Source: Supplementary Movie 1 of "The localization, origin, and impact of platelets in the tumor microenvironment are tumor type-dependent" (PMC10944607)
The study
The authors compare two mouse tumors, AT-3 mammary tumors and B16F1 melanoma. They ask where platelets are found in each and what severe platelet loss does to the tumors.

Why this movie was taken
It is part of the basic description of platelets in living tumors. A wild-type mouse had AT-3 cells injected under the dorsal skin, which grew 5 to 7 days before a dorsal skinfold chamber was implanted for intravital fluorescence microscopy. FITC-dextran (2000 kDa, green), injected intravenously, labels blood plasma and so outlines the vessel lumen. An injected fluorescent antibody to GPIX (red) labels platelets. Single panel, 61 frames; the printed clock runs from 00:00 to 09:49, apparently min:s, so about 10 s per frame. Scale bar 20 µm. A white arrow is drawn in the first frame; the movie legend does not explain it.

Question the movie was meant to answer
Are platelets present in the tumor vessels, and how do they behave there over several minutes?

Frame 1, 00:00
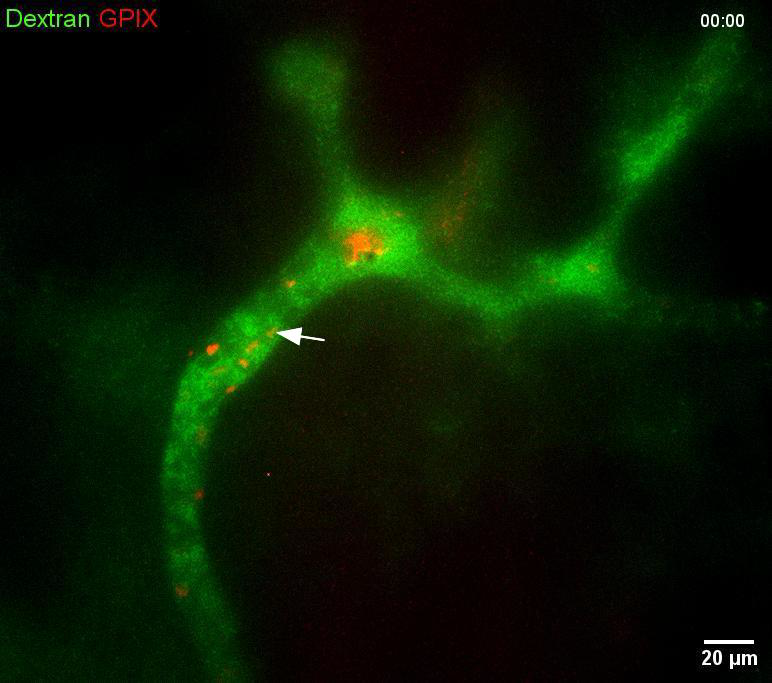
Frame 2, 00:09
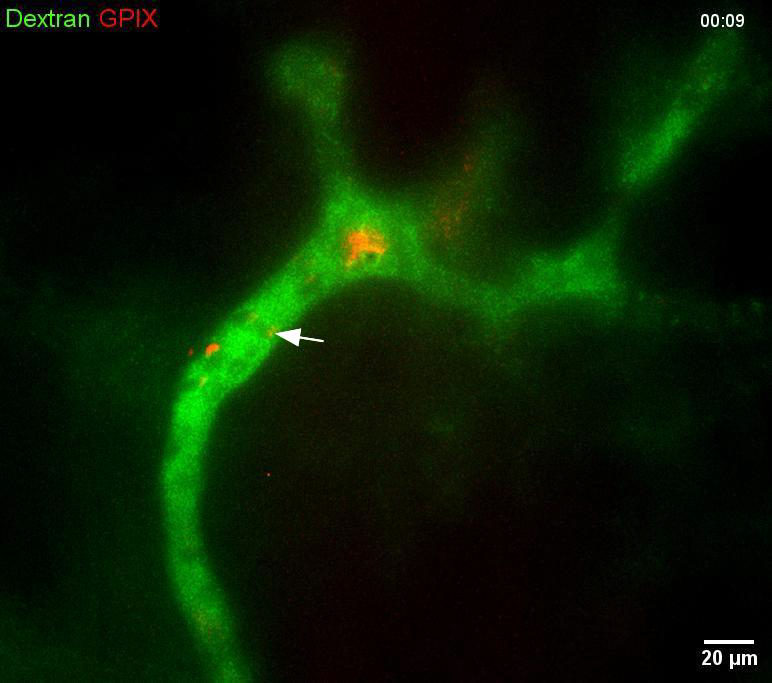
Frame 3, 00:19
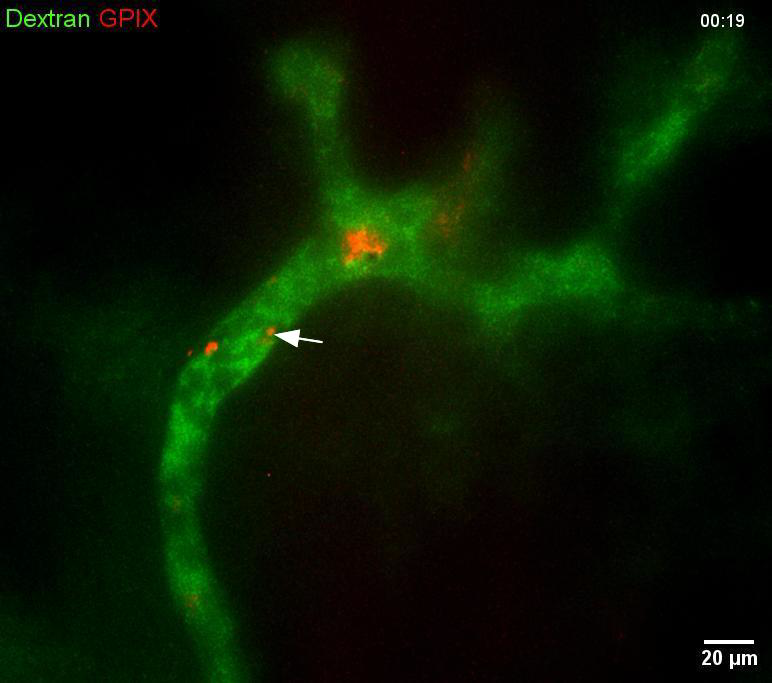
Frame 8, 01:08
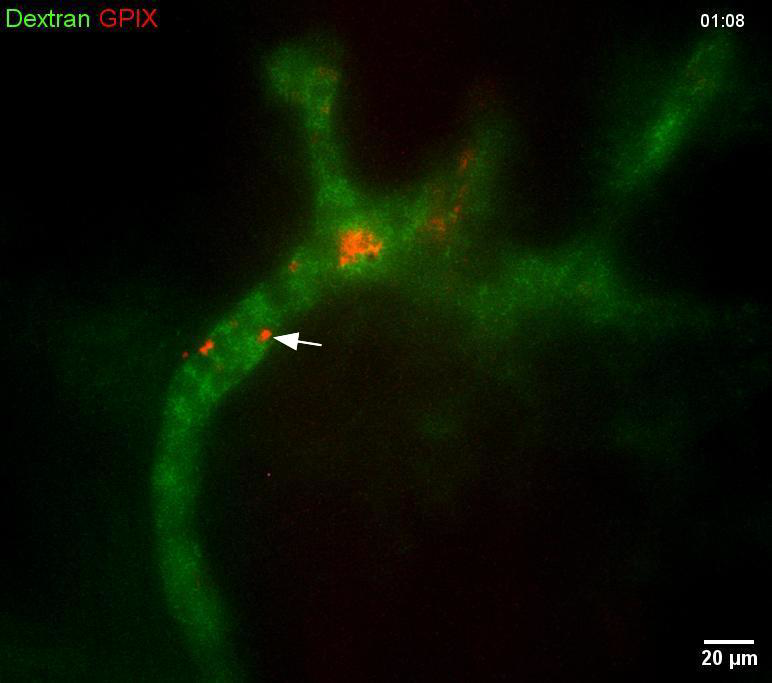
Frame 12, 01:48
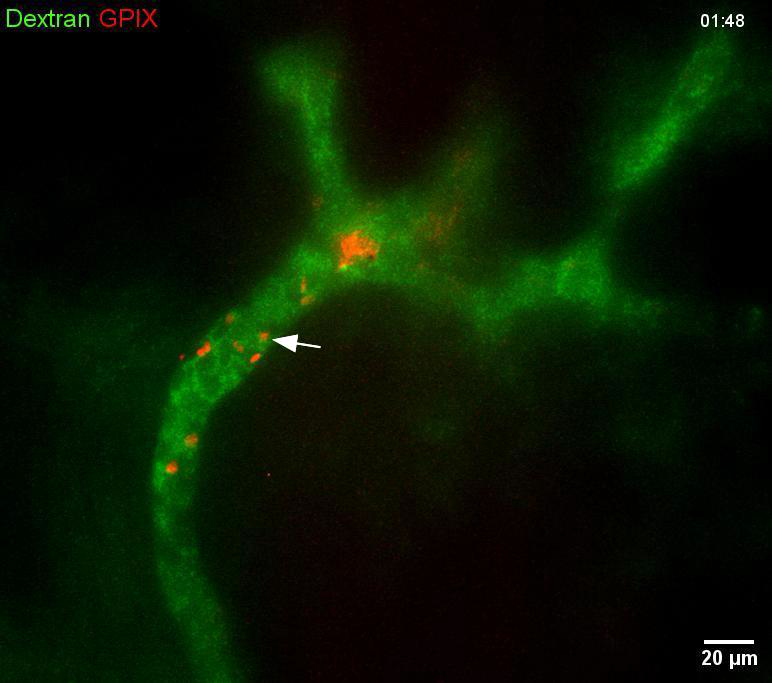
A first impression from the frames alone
Two of the longest-held platelets lie on or just outside the dextran-filled lumen, so they may be in the wall, outside it or in an unperfused stub. Seen: the larger body straddles the dextran edge and its tiny neighbour sits beyond it, most clearly at 00:29, 04:45, 06:33 and 08:21-08:50. Visitors lie within the dextran. The offset of the larger body from the arrowed platelet stays nearly constant to 09:30. Inference: at least the tiny body may be lodged between endothelial cells, in subendothelial matrix, in an endothelial or perivascular cell, or in a side stub without plasma flow. That would explain why it never leaves while wall visitors do, and the notes treat it only as luminal adhesion. The two channels shift independently and the dextran edge is blurred, so a small misregistration or a cell-free film with weak dextran could mimic this.

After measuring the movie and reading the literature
One tiny platelet-marked speck outside a tumor vessel's plasma
In one vessel of one mouse breast tumor, a single tiny speck carrying the platelet antibody stays just beyond the edge of the labelled plasma for nearly ten minutes, while the larger body beside it is simply stuck to the inside of the wall.

The first reader proposed that two long-held platelet bodies on the outer wall of a curved AT-3 tumor vessel lie on or outside the dextran-filled lumen. The tests that would settle this, confocal depth with a wall label, an isotype control and a late second platelet label, cannot be run here. Measurement does separate the two bodies.

The larger body is inside: its centre is beyond the half-maximum dextran edge in 0 of 41 tracked frames, a median 1.2 µm inside, where passing platelets also reach. It is an ordinary adherent platelet or small clump whose flank overlaps the blurred edge.

The tiny neighbour differs. It is visible in 52 of 56 sharp frames and moves with the tissue. It lies beyond the edge in 40 of 41 frames, median 2.8 µm, or 2.3 µm in the aligned average. This is one object in one vessel. Near the site, passing platelets stay about 2 µm inside the outer edge and 1 µm inside the inner edge, after setting aside dim outliers, so a steady channel offset is about 0.5 µm and in the wrong direction to explain it. Against this, per-frame registration scatters by about 1 µm, and in a few frames the speck is at or within 1 µm of the edge.

What it is remains untested. If the camera-based macroscope is widefield, the half-maximum underestimates a round vessel by perhaps 1.5-1.8 µm (calculation), leaving the speck within the wall, just outside it, or in a plasma-poor recess. It has half the area and less than half the brightness of the arrowed platelet. The non-tumor movie also holds a same-sized red spot away from visible vessels, though its motion follows the tissue only roughly. Debris or antibody uptake is therefore at least as likely as an intact platelet. Long residence is no guide, since the luminal bodies stay as long. None of the five other movies opened gave a clear tracked tumor repeat.

The paper shows perivascular GPIX-positive platelets in fixed AT-3 sections and reports no transmigration live. Its Fig. 3 appears to show this vessel, with the speck unremarked at the corner. Platelets outside tumor vessels are described elsewhere. What is left is one possible live example of a known location.

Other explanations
1. Platelet fragment, antibody uptake by a wall or perivascular cell, or autofluorescent debris (~45%). For: small, dim; non-tumor Movie 8 holds a spot of the same area (3.7 µm²), about 13 µm from the nearest dextran in one direction, detected in 91/91 frames. Against that control: its drift only roughly follows the green tissue shift (mismatch up to about 9 px in y and 18 px in x), so it may move, lie at another depth or sit in an unlabelled vessel.
2. Intact platelet in or outside the wall (~20%). For: sections, position. Against: size, no second label.
3. Luminal but in a plasma-poor recess, closed stub, or thin extension of L (~30%). For: 2000 kDa dextran is excluded from the surface coat and may miss narrow recesses (general knowledge); the edge is slightly indented here; the widefield edge is uncertain. Against: by eye no red bridge from L to T in the mean image and no stub in green. The green bump at T is uninformative: a fixed hot pixel shows the same.
4. Systematic misregistration (<5%): counter to the two-wall test, though that test rests on extreme values after setting aside three dim outliers.
5. Noise or fixed camera spot (<1%): checks.

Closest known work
Nearest, opened: PMC10944607 (source). Same: GPIX-positive bodies just outside AT-3 vessels, in fixed sections. Differs: not described in live imaging. Left as new: one live example of a possible perivascular position, identity unproved. PMC4016490 (passages opened): states that abundant platelets are found outside tumor vessels; no live position. PMC8294767 (passages opened): platelet extravasation in an ovarian tumor chip. PMC8086046 (passages opened): single extravascular platelets in allergic cremaster by immunostaining, with intravital adhesion; not tumor. PMC5408413 (search abstract only): extravasated platelet aggregation in gastric cancer.

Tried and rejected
Rejected: L outside (0/41). Rejected: fixed camera spot. Disfavoured: systematic channel shift. Rejected as evidence: persistence, since luminal A and L persist too; the green bump at T (hot pixel shows the same). Green-based registration was too noisy per frame, so frames were aligned on A. Other persistent red peaks in the field are annotation, the junction cluster or a dim-dextran branch, not clean extravascular cases. Movie 3's edge measurement has no tracking and cannot confirm repeats. The non-tumor spot is a caution, not a clean control, because its motion only roughly follows the tissue.

